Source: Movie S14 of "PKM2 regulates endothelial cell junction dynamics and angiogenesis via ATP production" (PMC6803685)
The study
The authors silence PKM2 with siRNA, or inhibit its activity with the drug shikonin, in human umbilical vein endothelial cells (HUVECs) and in mouse retina, and test effects on cell-cell junctions, collective migration, ATP levels and vessel sprouting.

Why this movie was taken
It belongs to a set of four (S11-S14) of HUVEC monolayers expressing LifeAct-EGFP, with vehicle or shikonin, before or after VEGF. This one is most likely shikonin plus VEGF (50 ng/ml in the methods, 20 ng/ml in the figure legend); its own caption was not available, so the treatment is inferred from the series order. Green is LifeAct-EGFP, which labels F-actin. Single panel, live confocal microscopy at 37 °C. 15 frames, 1 min apart; printed clock 00:00 to 00:14, read as hh:mm. Whether time zero is the moment of VEGF addition is not stated. Scale bar 10 µm (from the series captions).

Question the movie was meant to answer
How does F-actin at the borders between neighbouring endothelial cells behave over time under this treatment?

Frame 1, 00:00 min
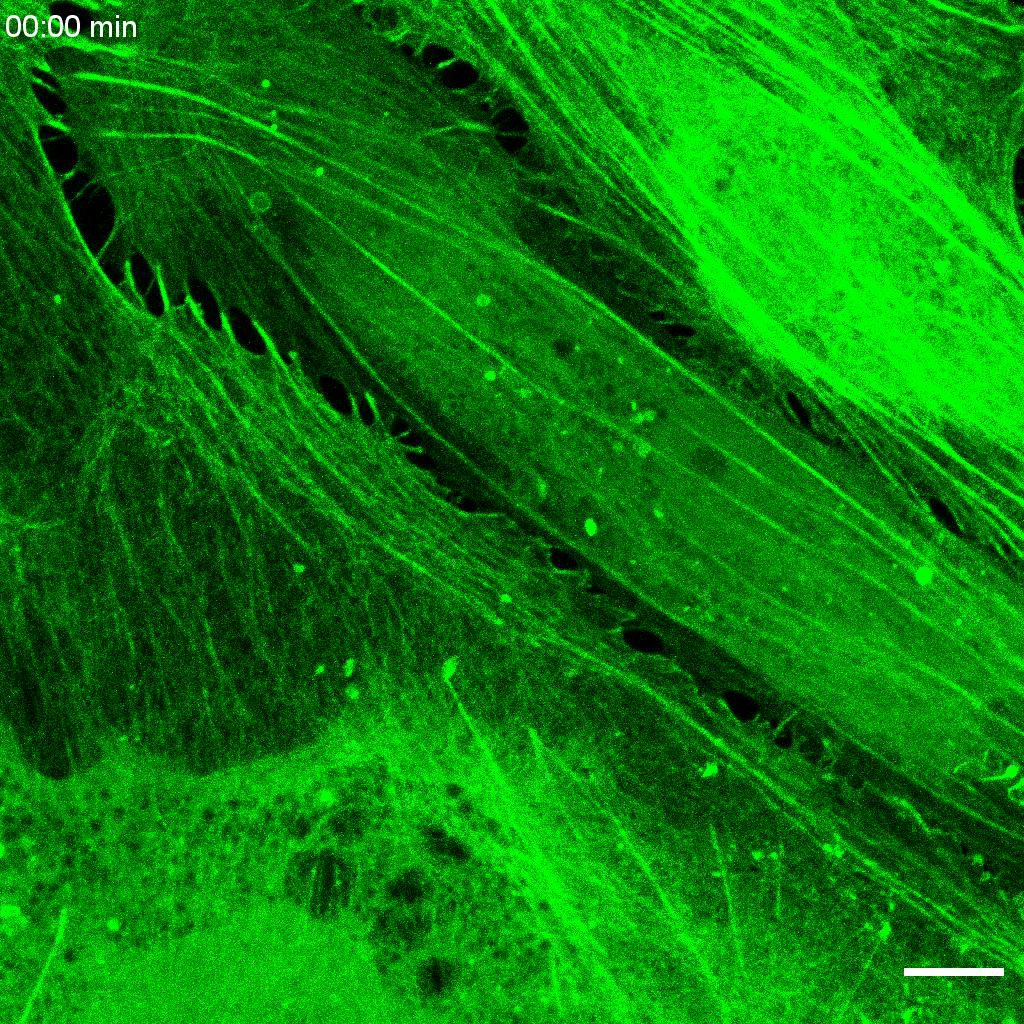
These are endothelial cells of a HUVEC monolayer, a model of the vessel lining, where VE-cadherin holds neighbours together and links through catenins to F-actin, here labelled by LifeAct-EGFP. In endothelium generally, actin belts and small Arp2/3-driven protrusions seal the border, while myosin II in stress fibres pulls on it; VEGF tips that balance toward loosening and remodelling. Both actin turnover and myosin consume ATP, and the experiment asks whether borders can still remodel when shikonin inhibits PKM2, a glycolytic enzyme that makes ATP. The same cells appear in the companion film of shikonin alone, so the drug is very likely present; that VEGF has now been added is inferred from the series.

At the start, the junctions are already discontinuous. The long central cell meets its neighbours across rows of oval gaps, a few micrometres wide and empty of LifeAct, separated by thin actin bridges that probably mark surviving adhesions or retraction fibres. At its blunt end, the neighbour's edge is a smooth, concave actin cable, as expected under tension. Stress fibres run lengthwise through the central cell and along the flanking borders, so much of the pull is probably parallel to the junction. The brightest neighbour has dense bundles, but its overall signal may reflect higher LifeAct expression. This frame alone cannot say whether the gaps are opening or closing. In the shikonin-alone film, however, the blunt-end gaps were already enlarging, so their opening need not depend on VEGF; whether the drug caused it remains open.

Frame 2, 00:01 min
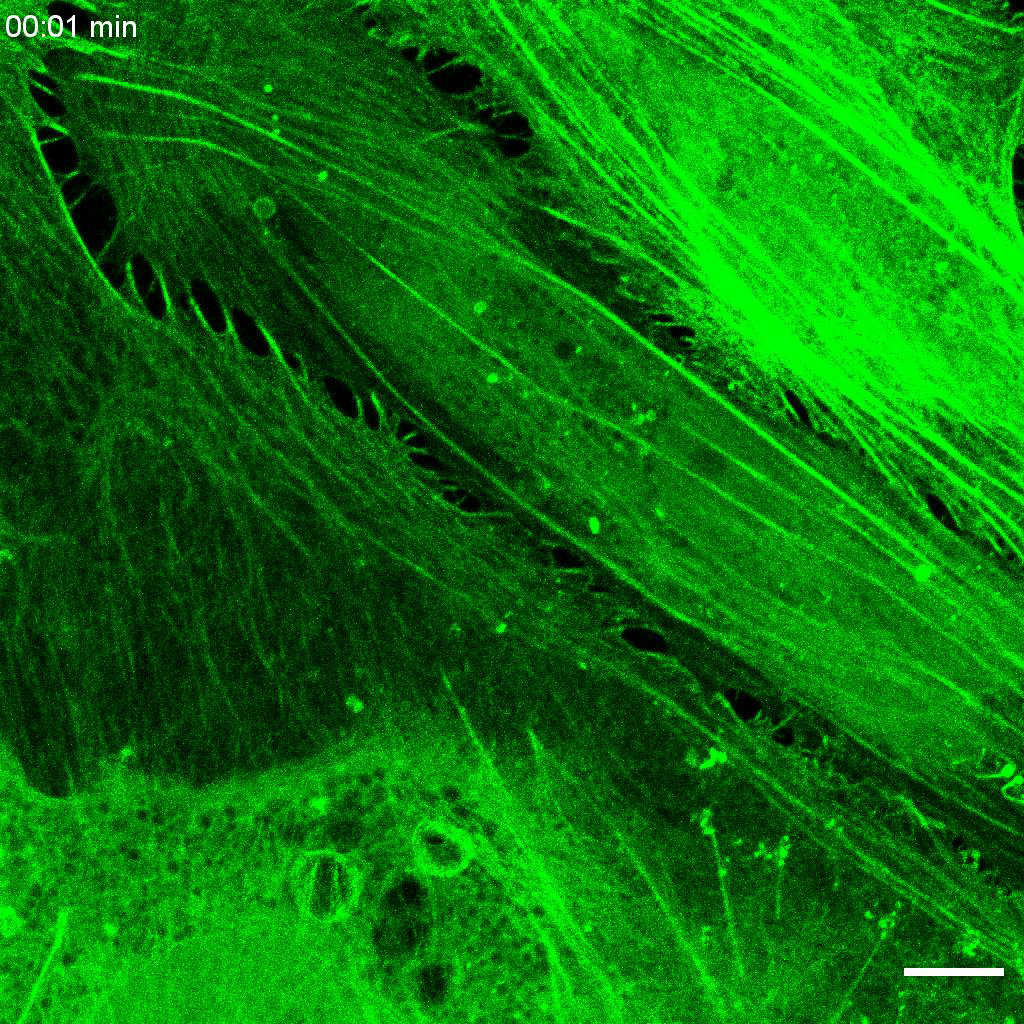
Most of the junctional gaps persist with their actin bridges in place over this minute, so neither wholesale resealing nor collapse of the border is under way. The concave cable at the central cell's blunt end nearly holds its course, consistent with a sustained balance between tension and the remaining attachments. Along the lower flank, a few narrow gaps look slightly wider and their bridges clearer. Across the seam, the brightest neighbour shows more fine actin fringe beside its dense bundles, possibly Arp2/3-driven protrusion reaching toward the central cell. Stress fibres and puncta also sharpen or fade elsewhere, however, so a small focus shift could explain part of both changes.

In the vacuolated cell below, LifeAct now rings two of the large dark compartments, while others nearby stay bare. That selectivity suggests local F-actin assembly around vacuole-like or macropinosome-like membranes, though the focal plane may simply cut them differently. Rings that persist or spread would favour assembly. This cell's upper edge also draws back by about 1-1.5 µm, two to three times as far as its interior shifts, which could be early retraction or the same focus change.

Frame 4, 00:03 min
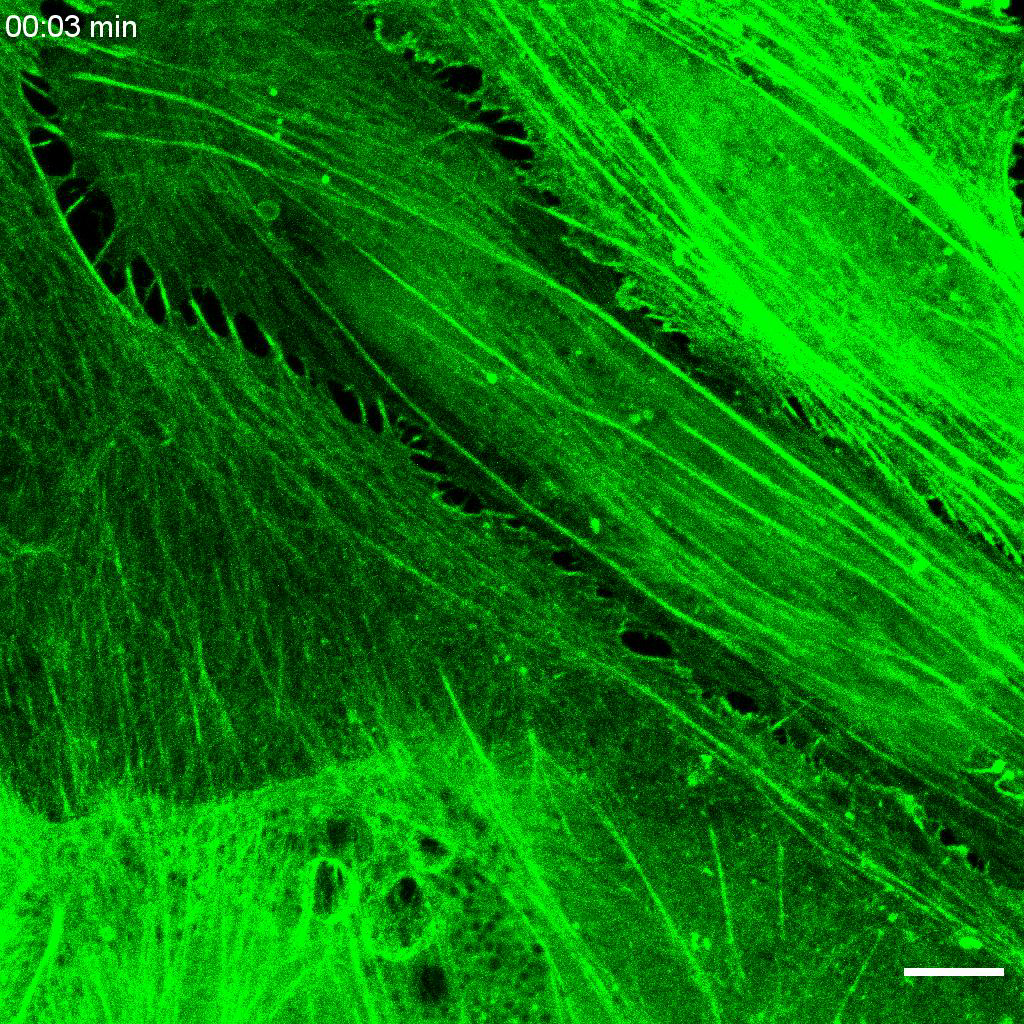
The central cell's two borders are now behaving differently. On the side facing the brightest neighbour, the upper gaps narrow as a toothed, ruffled LifeAct fringe becomes clearer along the seam, which suggests Arp2/3-driven protrusion closing them locally. On the opposite flank, most gaps and bridges persist: one larger gap lengthens slightly while the next one shrinks, so remodelling there is patchy. At the blunt end the neighbour's cable has moved slightly outward, and bridges in the largest gap have shifted, probably through local adhesion turnover under tension.

The vacuolated cell keeps its two rings, one weaker, and a third compartment has gained one. That favours the assembly idea, although fine stress fibres now replace its vesicle-filled cytoplasm, suggesting a more basal focus. The same shift could sharpen the fringe and contribute to the roughly 2 µm apparent retreat of this cell's upper edge, so I would not yet call that contraction.

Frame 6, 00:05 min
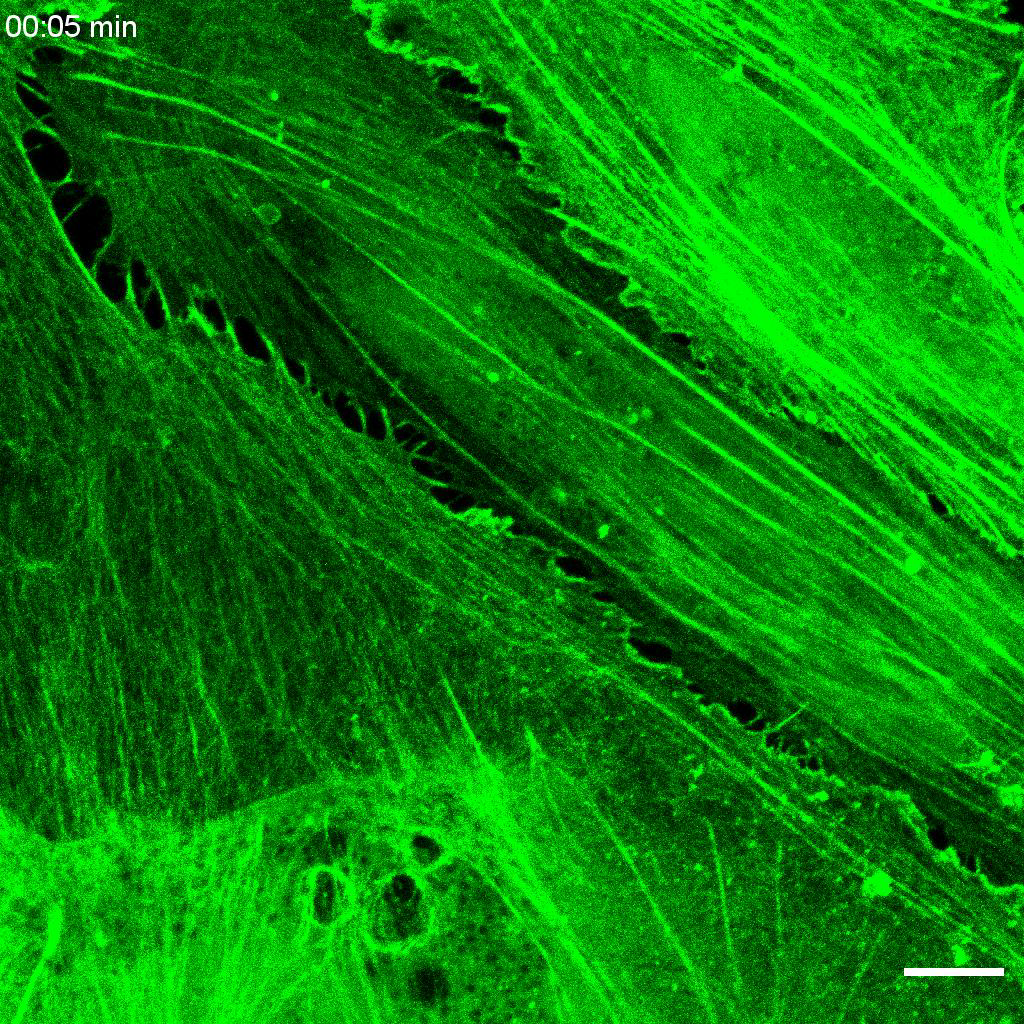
The lower-flank neighbour has joined in the edge remodelling. Dense LifeAct ruffles build up over two minutes at the end of the main gap row and partly fill one gap nearer the blunt end, while farther along a lacy actin edge becomes more continuous. Such rapid, local assembly suggests Arp2/3-driven protrusion reaching across holes, so any drug present has not abolished it. On the brightest neighbour's side, fringe continues to narrow the upper gaps. Closure is not general, however: at the blunt end the cable shifts outward by under 1 µm and the gaps stay open or widen slightly, as if tension or neighbour retraction still prevails there.

The vacuolated cell's upper edge retreats steadily by about another 2 µm, farther than its vacuoles move, while its vesicles come partly back into view. That makes focus alone a weaker explanation and real retraction more likely, though advance by the overlying neighbour could also contribute. The actin rings persist, favouring assembly at those compartments.

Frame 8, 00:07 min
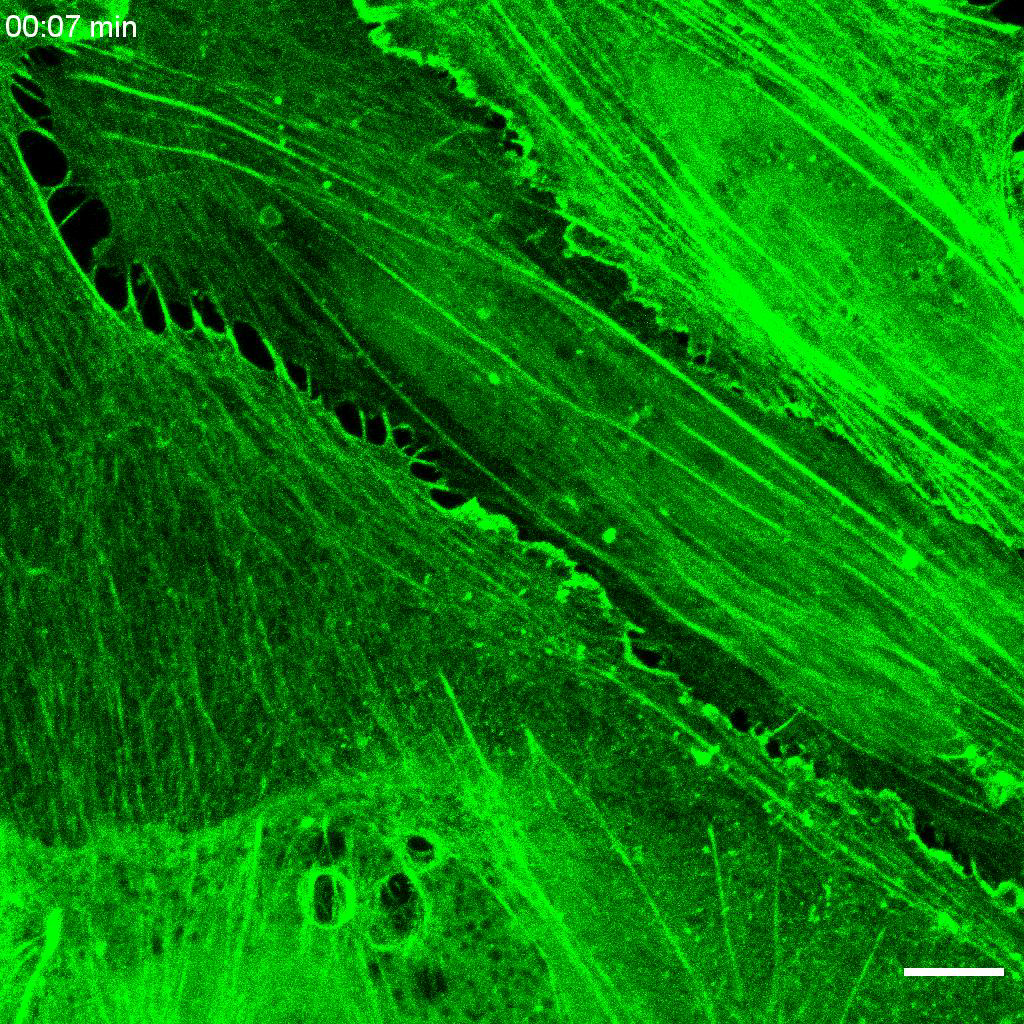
The lower-flank neighbour's protrusive repair now spreads along its border. Its dense LifeAct ruffle broadens first, then fresh ruffles close the next gap within about a minute and merge into a nearly continuous irregular band more than 10 µm long by 7 min. The following gap narrows as well. Such short-lived sheets at gaps resemble the junction-associated intermittent lamellipodia (JAIL) of endothelium, where local loss of VE-cadherin is thought to activate Rac and Arp2/3 so that the protrusion overlaps the neighbour and lays down new adhesion (PMC7815704). Separate gaps could then trigger repair one after another here, although neither VE-cadherin nor Rac is visible. The brightest neighbour's fringe also seals most of its upper gaps and a small one farther along.

Repair is not stable everywhere. Nearer the blunt end, the ruffle that had partly filled a gap is gone by 6 min, leaving open holes and thin bridges at 7 min, so tension or failed adhesion probably undid that attempt. The cable bordering the largest gaps shifts only slightly outward.

The vacuolated cell's edge retreats by less than 1 µm, so its withdrawal has slowed. One vacuole's actin ring thickens, further favouring local assembly.

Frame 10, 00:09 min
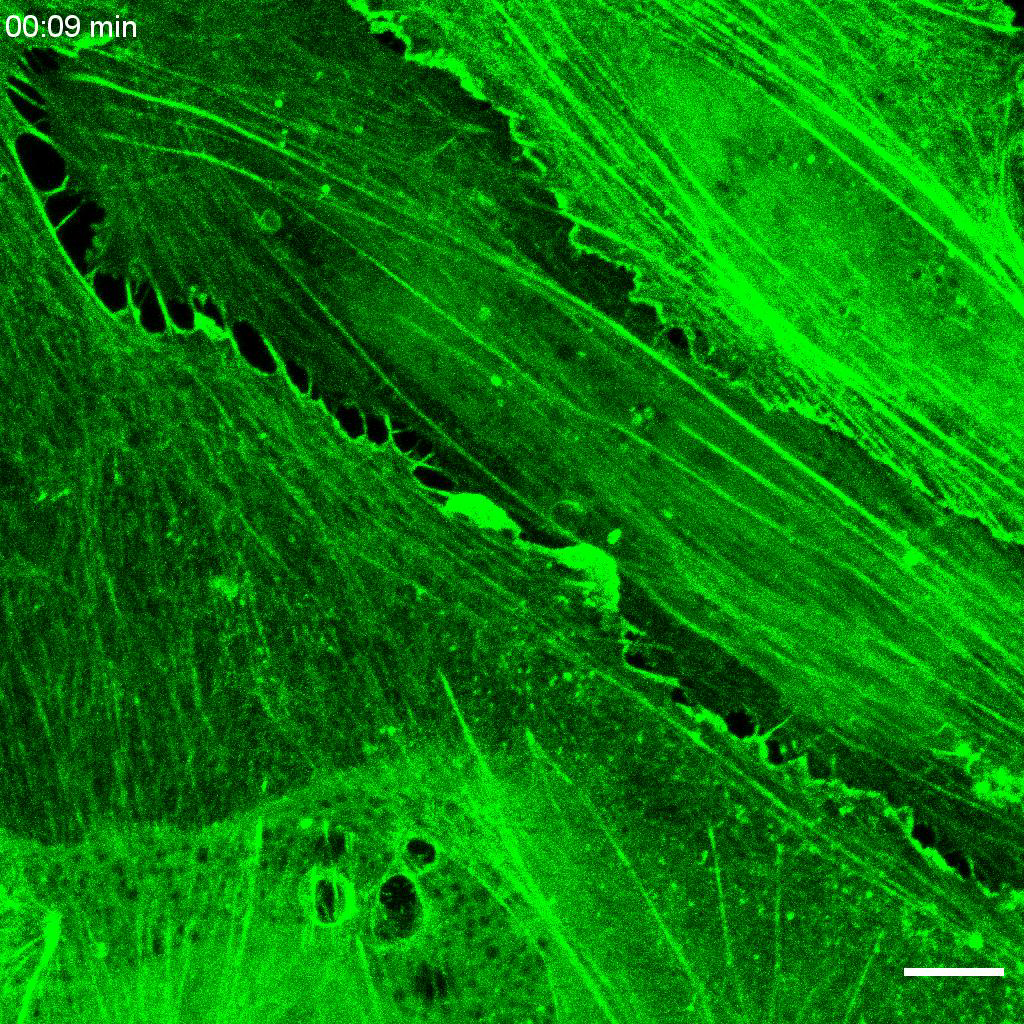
The lower-flank neighbour now concentrates its repair in two dense protrusive sheets. Its lacy actin band compacts within a minute and thickens by 9 min into patches roughly 7-8 µm long, joined by a thin, smooth edge. This suggests rapid Arp2/3-driven lamellipodial assembly, though folded or piled-up ruffles could also raise LifeAct intensity. The first sheet fills the gap at its leading end, while the next gap becomes larger, so sealing advances only locally. Nearer the blunt end, another dense ruffle builds among the thin bridges, a renewed attempt in the region where repair failed earlier.

The largest gaps remain open as their cable moves slightly farther outward, but the central cell's own margin turns ragged and extends small lobes into one of them. At its opposite end, a dense F-actin patch that first showed inside the central cell at 5 min is now about 4 µm across, so this cell assembles actin too, but away from the gaps. Openings farther along the lower flank enlarge, and a distinct hole appears on the brightest neighbour's side, so closure there is not secure either. Local tension or adhesion turnover probably offsets protrusion.

The vacuolated cell's edge has stopped retreating, and its actin rings persist.

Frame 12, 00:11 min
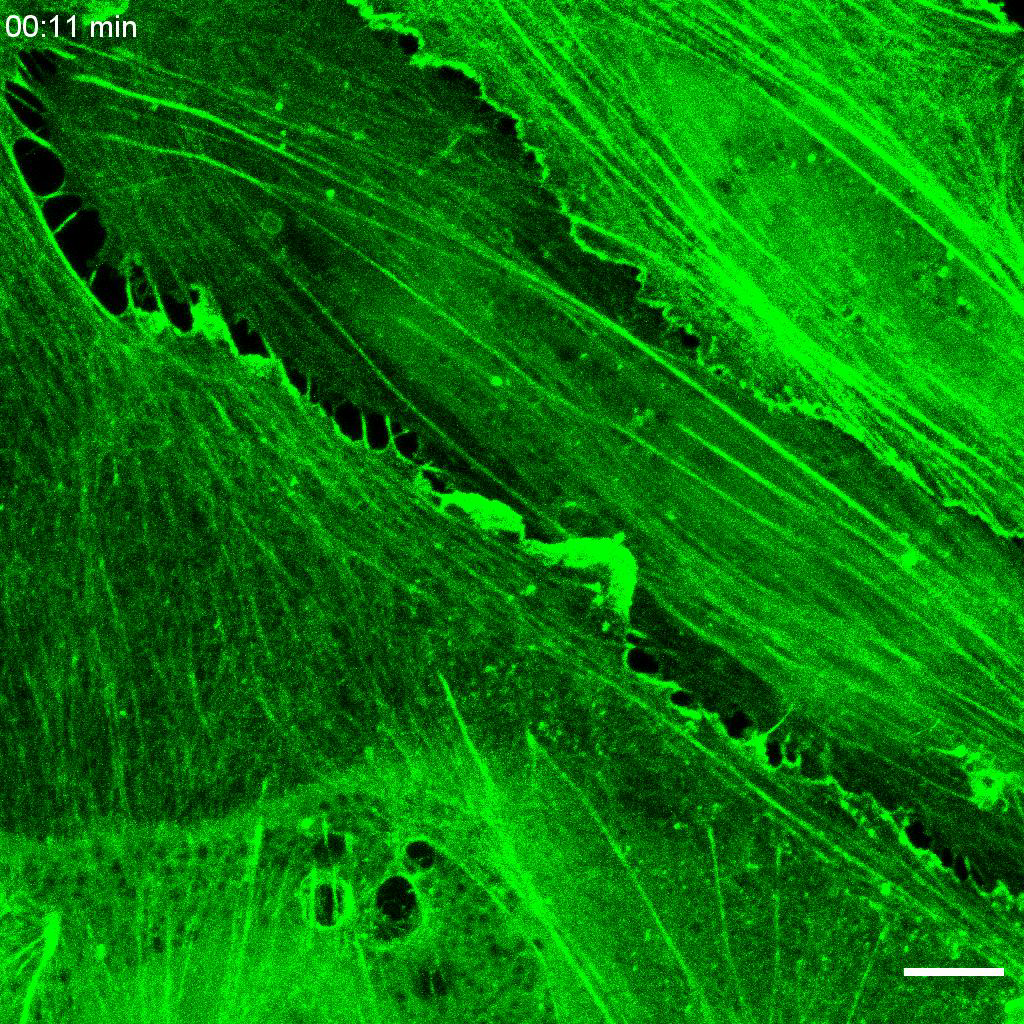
The lower-flank neighbour extends its repair toward the blunt end. New dense LifeAct ruffles spread among the thin bridges there, and another starts as a thickened rim at the base of the next gap, then fills part of it by 11 min. The gap that had widened beside the first sheet is now nearly filled, while the second sheet almost doubles in area and advances about 2 µm toward the central cell. This fits Arp2/3-driven protrusion starting at gap edges, and shows that an earlier failure does not prevent another attempt.

The central cell, however, loses the small lobes it had pushed into one of the largest gaps, leaving a rounder, wider hole, probably through retraction after failed adhesion. The gap just beyond the second sheet, almost shut at 9 min, also reopens as a clear oval, so this spot flickers rather than seals. On the brightest neighbour's side, the upper fringe smooths and small gaps reappear, so sealing there was temporary.

The vacuolated cell's edge is essentially stationary. One vacuole's ring has thinned, suggesting its actin coat is also dynamic, unless focus shifted, while the large compartment beside it loses the haze across its interior and becomes a rounder, darker lumen. The vacuoles may thus be clearing or swelling, or a clearer section of one has come into focus.

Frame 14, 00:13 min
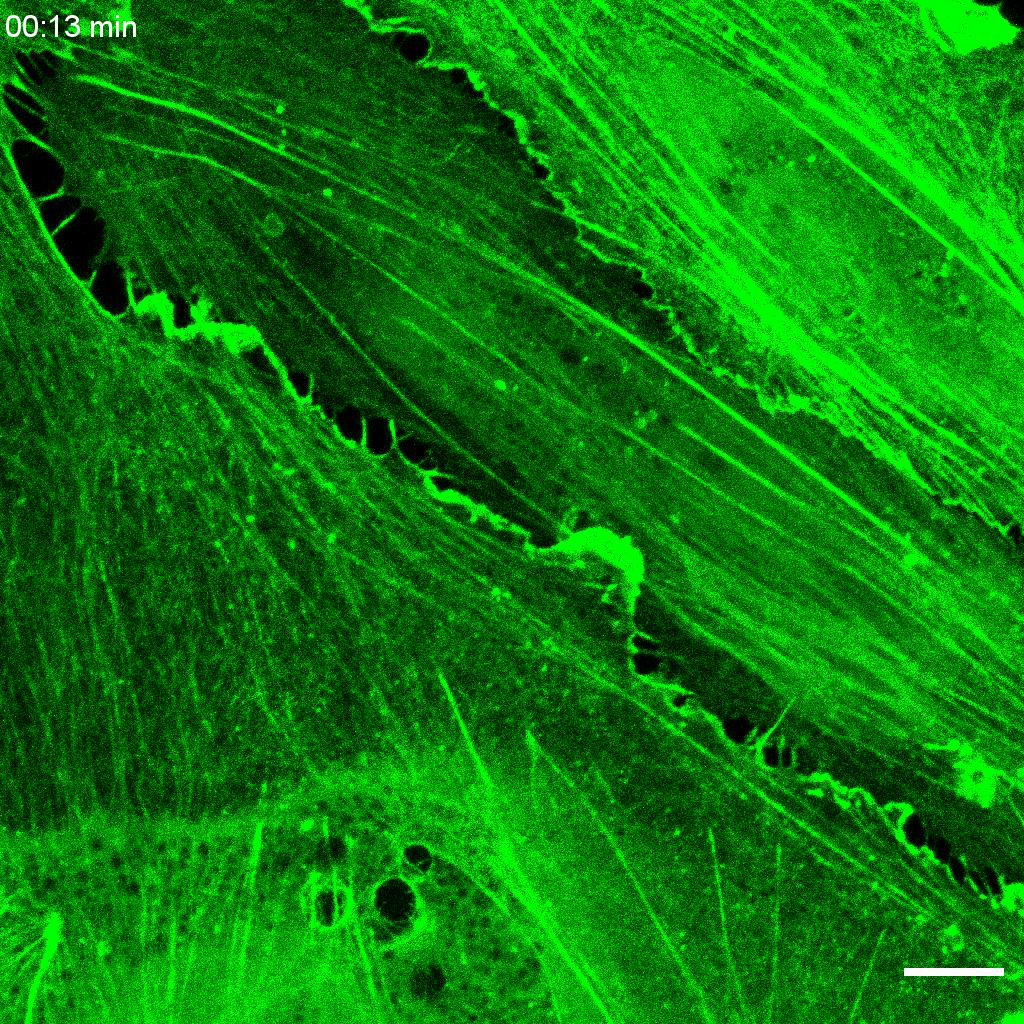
The lower-flank neighbour is dismantling one protrusive sheet while building others. Its first sheet bunches into a mound by 12 min and is only a thin, irregular band by 13 min, consistent with ruffle folding followed by rapid actin disassembly. No large hole reopens there; faint LifeAct remains, so the sheet may have overlapped a thin central-cell lamella, and its withdrawal need not mean lost contact. In other endothelial cultures, such lamellipodia retract after gathering VE-cadherin into the junction (PMC7815704). The second sheet stays dense but becomes more compact. The thin, faint ring ahead of it was already visible as an arc inside the central cell at 8-9 min, before the sheet reached it, so it is more likely a compartment or dorsal ruffle there than a cup made by this sheet.

Toward the blunt end, separate ruffles merge into a band about 14 µm long that fills or narrows several gaps, so the renewed attempt is succeeding there for now. Between these zones, however, bridged gaps persist and one widens, and the largest gaps remain open. The brightest neighbour's border is equally mixed: one upper hole enlarges as a smaller gap lower down closes. At its far corner, or in the next cell beyond, a dense patch of F-actin appears between 12 and 13 min; a smaller burst flashed there at 6 min, so this is probably a recurrent ruffle.

